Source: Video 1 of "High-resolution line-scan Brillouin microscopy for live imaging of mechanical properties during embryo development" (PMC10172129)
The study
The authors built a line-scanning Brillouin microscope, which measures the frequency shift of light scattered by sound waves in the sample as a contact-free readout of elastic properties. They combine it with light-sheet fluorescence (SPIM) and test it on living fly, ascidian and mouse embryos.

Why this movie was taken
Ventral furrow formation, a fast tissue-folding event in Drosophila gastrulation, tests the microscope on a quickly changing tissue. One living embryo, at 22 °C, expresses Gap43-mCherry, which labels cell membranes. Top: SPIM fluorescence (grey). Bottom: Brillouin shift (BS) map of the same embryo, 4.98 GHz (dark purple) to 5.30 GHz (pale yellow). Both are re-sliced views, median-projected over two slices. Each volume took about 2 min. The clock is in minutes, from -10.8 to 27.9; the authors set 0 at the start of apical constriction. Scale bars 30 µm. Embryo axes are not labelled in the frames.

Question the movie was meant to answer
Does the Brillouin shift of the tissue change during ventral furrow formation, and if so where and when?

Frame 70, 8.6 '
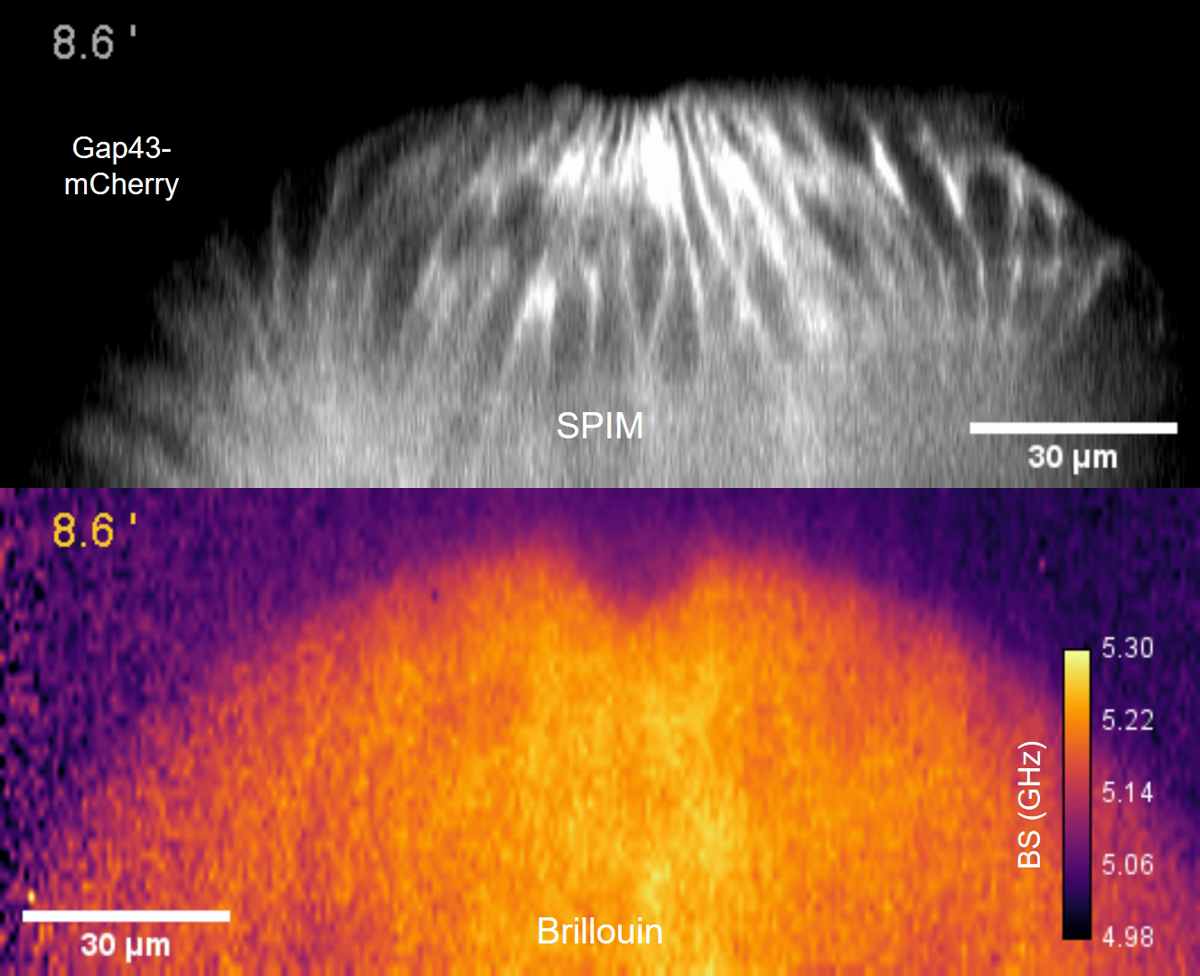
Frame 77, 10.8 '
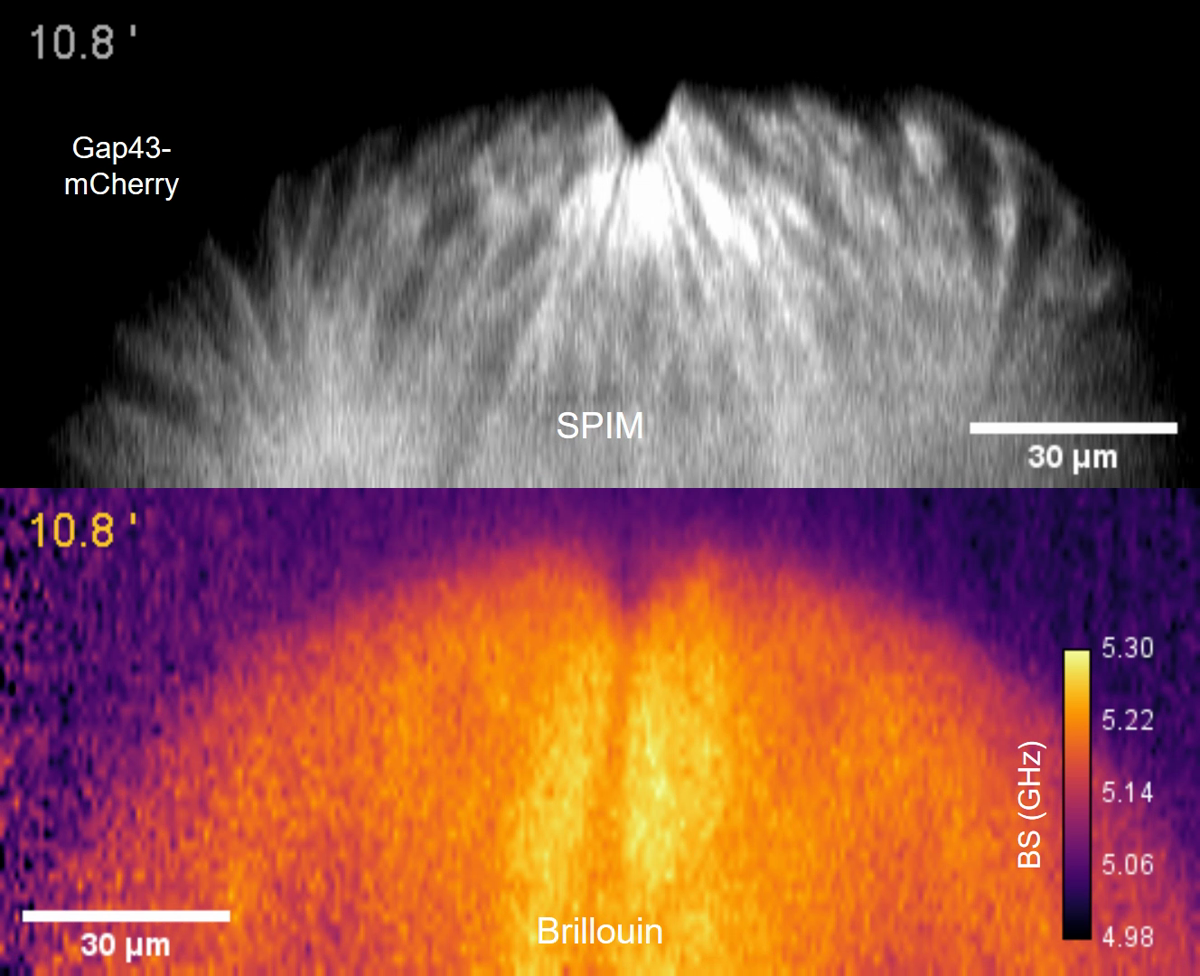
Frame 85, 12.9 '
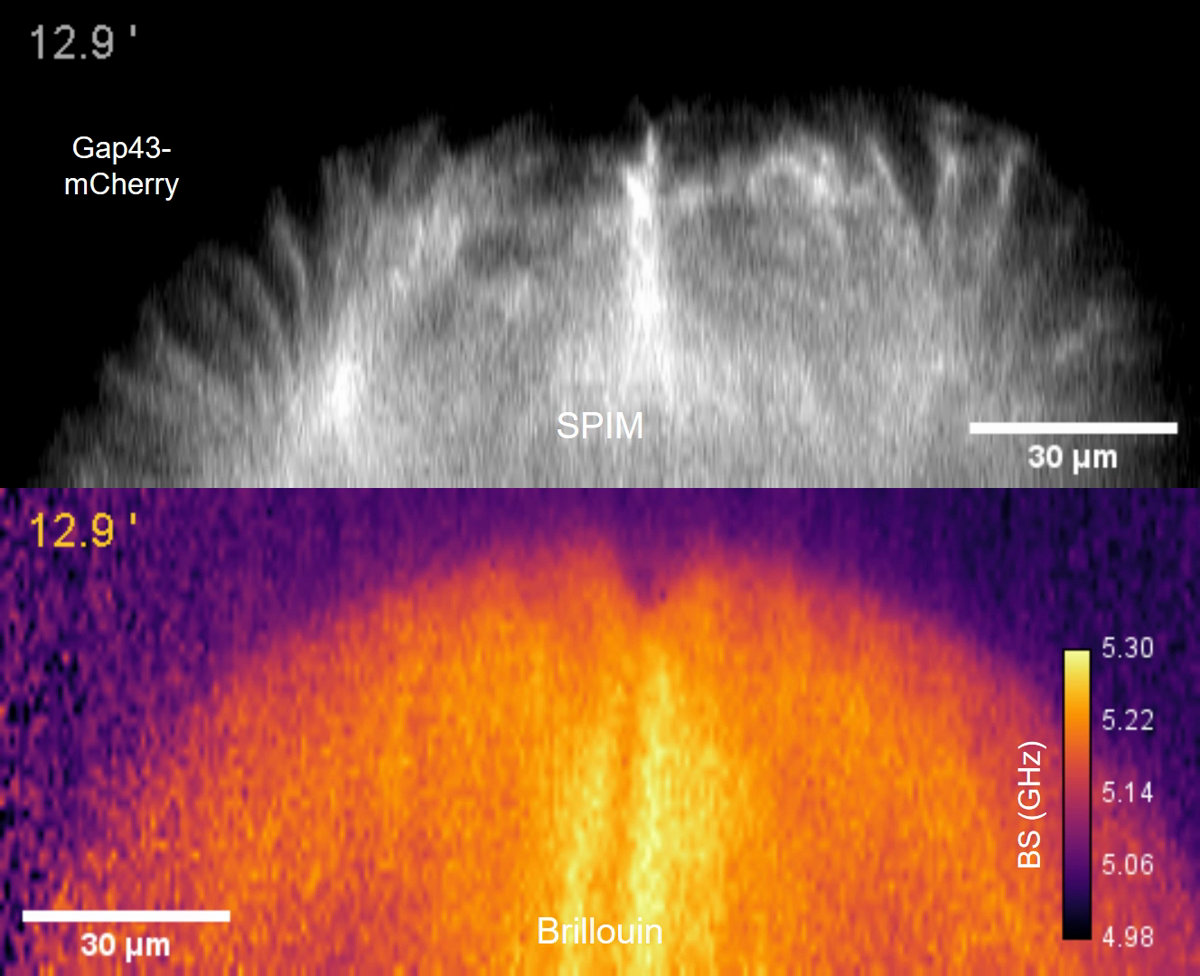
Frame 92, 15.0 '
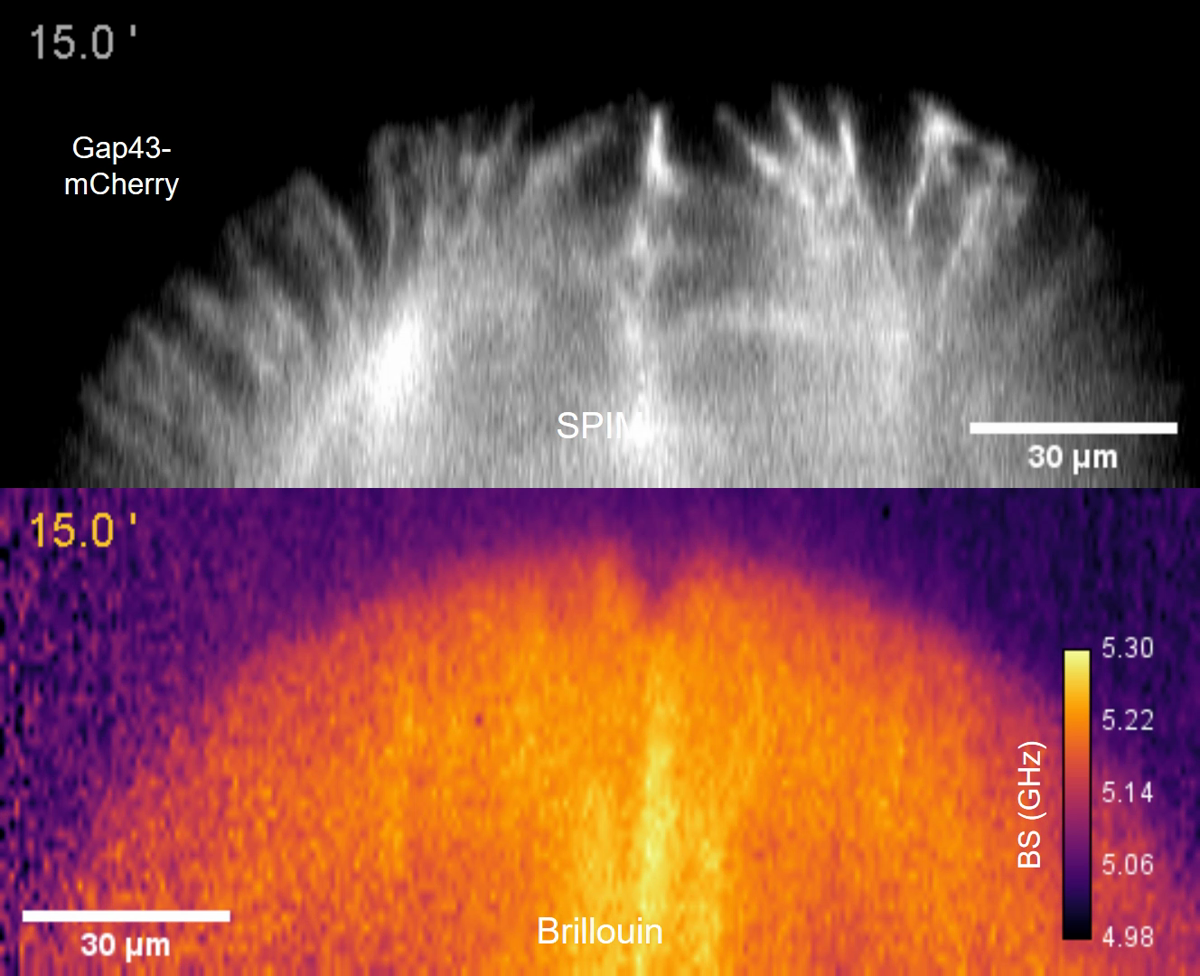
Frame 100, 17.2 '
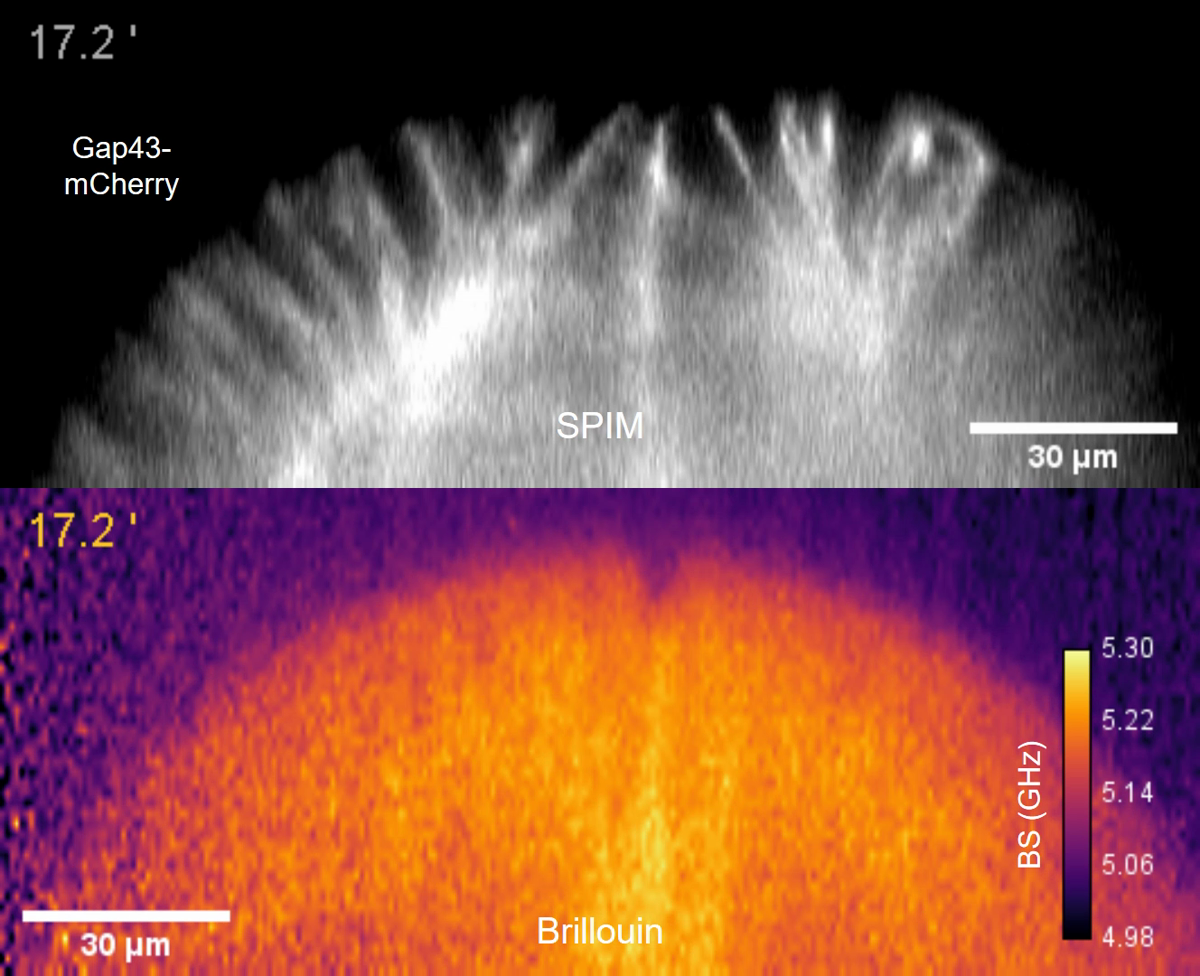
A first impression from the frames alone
Midline reverses from a low-shift seam to the highest-shift streak in about 4 min. Seen: at 10.8 min two high-shift bands, one stronger, flank a narrow low-shift midline seam. At 12.9 min the low line slants away to one side of the notch. By 15.0 min the left band has largely gone, and the brightest feature is a streak about 5 µm wide beneath the remaining notch. Notes 8-9 discuss the split, but not the reversal or the one-sided fade. A groove acting as a fixed lens or shadow should not easily give opposite signs while a notch persists, although its shape also changes. Inference: the low seam could be apposed apical surfaces with trapped fluid or apical cytoplasm, and the later streak compressed mesoderm after that space closes. Unequal optical paths through the groove walls remain a strong alternative.

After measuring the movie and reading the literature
Furrow notch slides over an already bright band
In one fly embryo, a dark line in the light-based stiffness map under the closing belly furrow seems to turn bright within four minutes, but the bright band was already there: the surface notch moves about 4 µm onto it while the other bright band fades.

No test of cause was possible: the movie gives one embryo, three relevant volumes and no spectra. What follows concerns where the signal lies.

During ventral furrow formation the central mesoderm constricts and folds inward, and its Brillouin shift rises and falls. The first reader saw a dark midline seam at 10.8 min become the brightest streak by 15.0 min.

The individual images are largely as described. At 10.8 min a left band (5.262 GHz) and right band (5.276) flank a low line near 5.23. At 12.9 min the low line slants left. At 15.0 min the left band has fallen to 5.246 and a streak about 7 µm wide dominates. Profile noise is about 4 MHz.

Relative to the notch, dark does become bright. At a fixed place it does not: the spot lowest at 10.8 min is not the maximum at 12.9, 15.0 or 17.2 min in 8 of 8 depth bands, and in 7 of 8 the brightest point is already right of it at 10.8. The notch moves about 4 µm while the embryo outline moves 0.3 µm or less, by a method that recovers imposed shifts. The notch slides onto an existing bright band.

Several measurements temper this. The old low spot brightens by 8-34 MHz at 12.9 min in 8 of 8 bands. At 19.3 min a weak maximum lies near the old low line in 3 of 8 bands. The fluorescent midline moves less than the Brillouin notch, and the channels were aligned by hand.

The one-sided fade is seen in this embryo only. Tissue and optics both remain possible. An idealised calculation shows that losing outer or central rays at 0.8 NA can raise or lower the shift by 11-33 MHz, so a changing groove could give both signs; other cases in the same calculation overshoot or undershoot the data. The supplement limits epi detection's insensitivity to refraction to low NA. The midgut movie has a low strip beside its cleft but no reversal was seen.

Fig. 2c plots the two-band state; the streak is not shown, and by eye the figure's clock runs one volume later than the video's. The nearest opened paper, PMC12259986, describes the transient rise beside the midline. What is left is a modest, unrepeated left-right difference, with the headline reversal best explained by notch movement.

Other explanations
(A) Groove optics contribute strongly to bands and low line: about 50%, compatible with the main explanation. For: structures run tens of µm below the groove; a low strip lies beside the midgut cleft; an idealised calculation for 0.8 NA epi detection gives +11 to +33 MHz if outer rays along the line are lost and -12 to -31 MHz if central rays are lost, so both signs and sizes are possible. The supplement calls epi detection insensitive to refraction only as a first approximation at low NA. Against: a toy model, and some of its cases miss the data: uniform loss of aperture gives +31 to +108 MHz with a line or up to +237 with a full cone, and pure tilt only -4 to -11 MHz at 5-8 degrees. Untested on real spectra.
(B) Low line is trapped fluid or apposed apices replaced in place by compressed mesoderm: about 15%. For: it starts near the notch, and the old low spot partly brightens at 12.9 min. Against: never the maximum there at 12.9-17.2 min in 8 of 8 bands; it lies about 3 µm left of the fluorescent seam at 12.9 min. Alignment of the channels was manual, using the furrow, so this offset is weak evidence.
(C) Fixed column pattern: up to about 7 MHz, not the main cause.
(D) Sideways embryo drift: 0.3 µm or less at 10.8-17.2 min, by a method that recovers imposed shifts. Slippage along the unseen axis, or slices crossing a closing front, is not excluded.

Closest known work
PMC12259986 (opened in part; figures not viewable): nearest known. Overlapping group, same kind of microscope; a transient mesodermal rise, largest in the 3 cell rows each side of the midline (N = 4 embryos for cell profiles), sub-apical, falling after invagination; reduced by Colcemid. Same: transient bright central mesoderm. Left as new: only the off-centre notch, the one-sided fade and the low line beside the band, in one embryo; not mentioned in the passages read. PMC10172129 (source, opened): same movie, mean rise and a plotted split. Not opened, search result only: PMC9823106 (Brillouin time-lapse of chick neural tube closure) and PMC11501813 (annular-pupil Brillouin-Raman).

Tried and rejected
Splice or repeated frames: each clock time is one still, so no intermediate times exist. Colour saturation: fraction above 5.295 GHz is constant over time, consistent with lettering and colour bar. Sideways drift: rejected, with a positive control. Fixed column pattern: real but small. Single-contour notch position is unstable at 8.6 min (2.9-6.9 µm) and less certain at 12.9 (4.4-6.7); settings agree within 1 µm at 10.8 and 15.0. Automatic fluorescence-notch detection failed after closure; the bright seam was used instead. Correction to my first draft: I had said the old low spot is never the maximum; this holds for 12.9-17.2 min only, and not in 3 of 8 bands near it at 19.3 min.

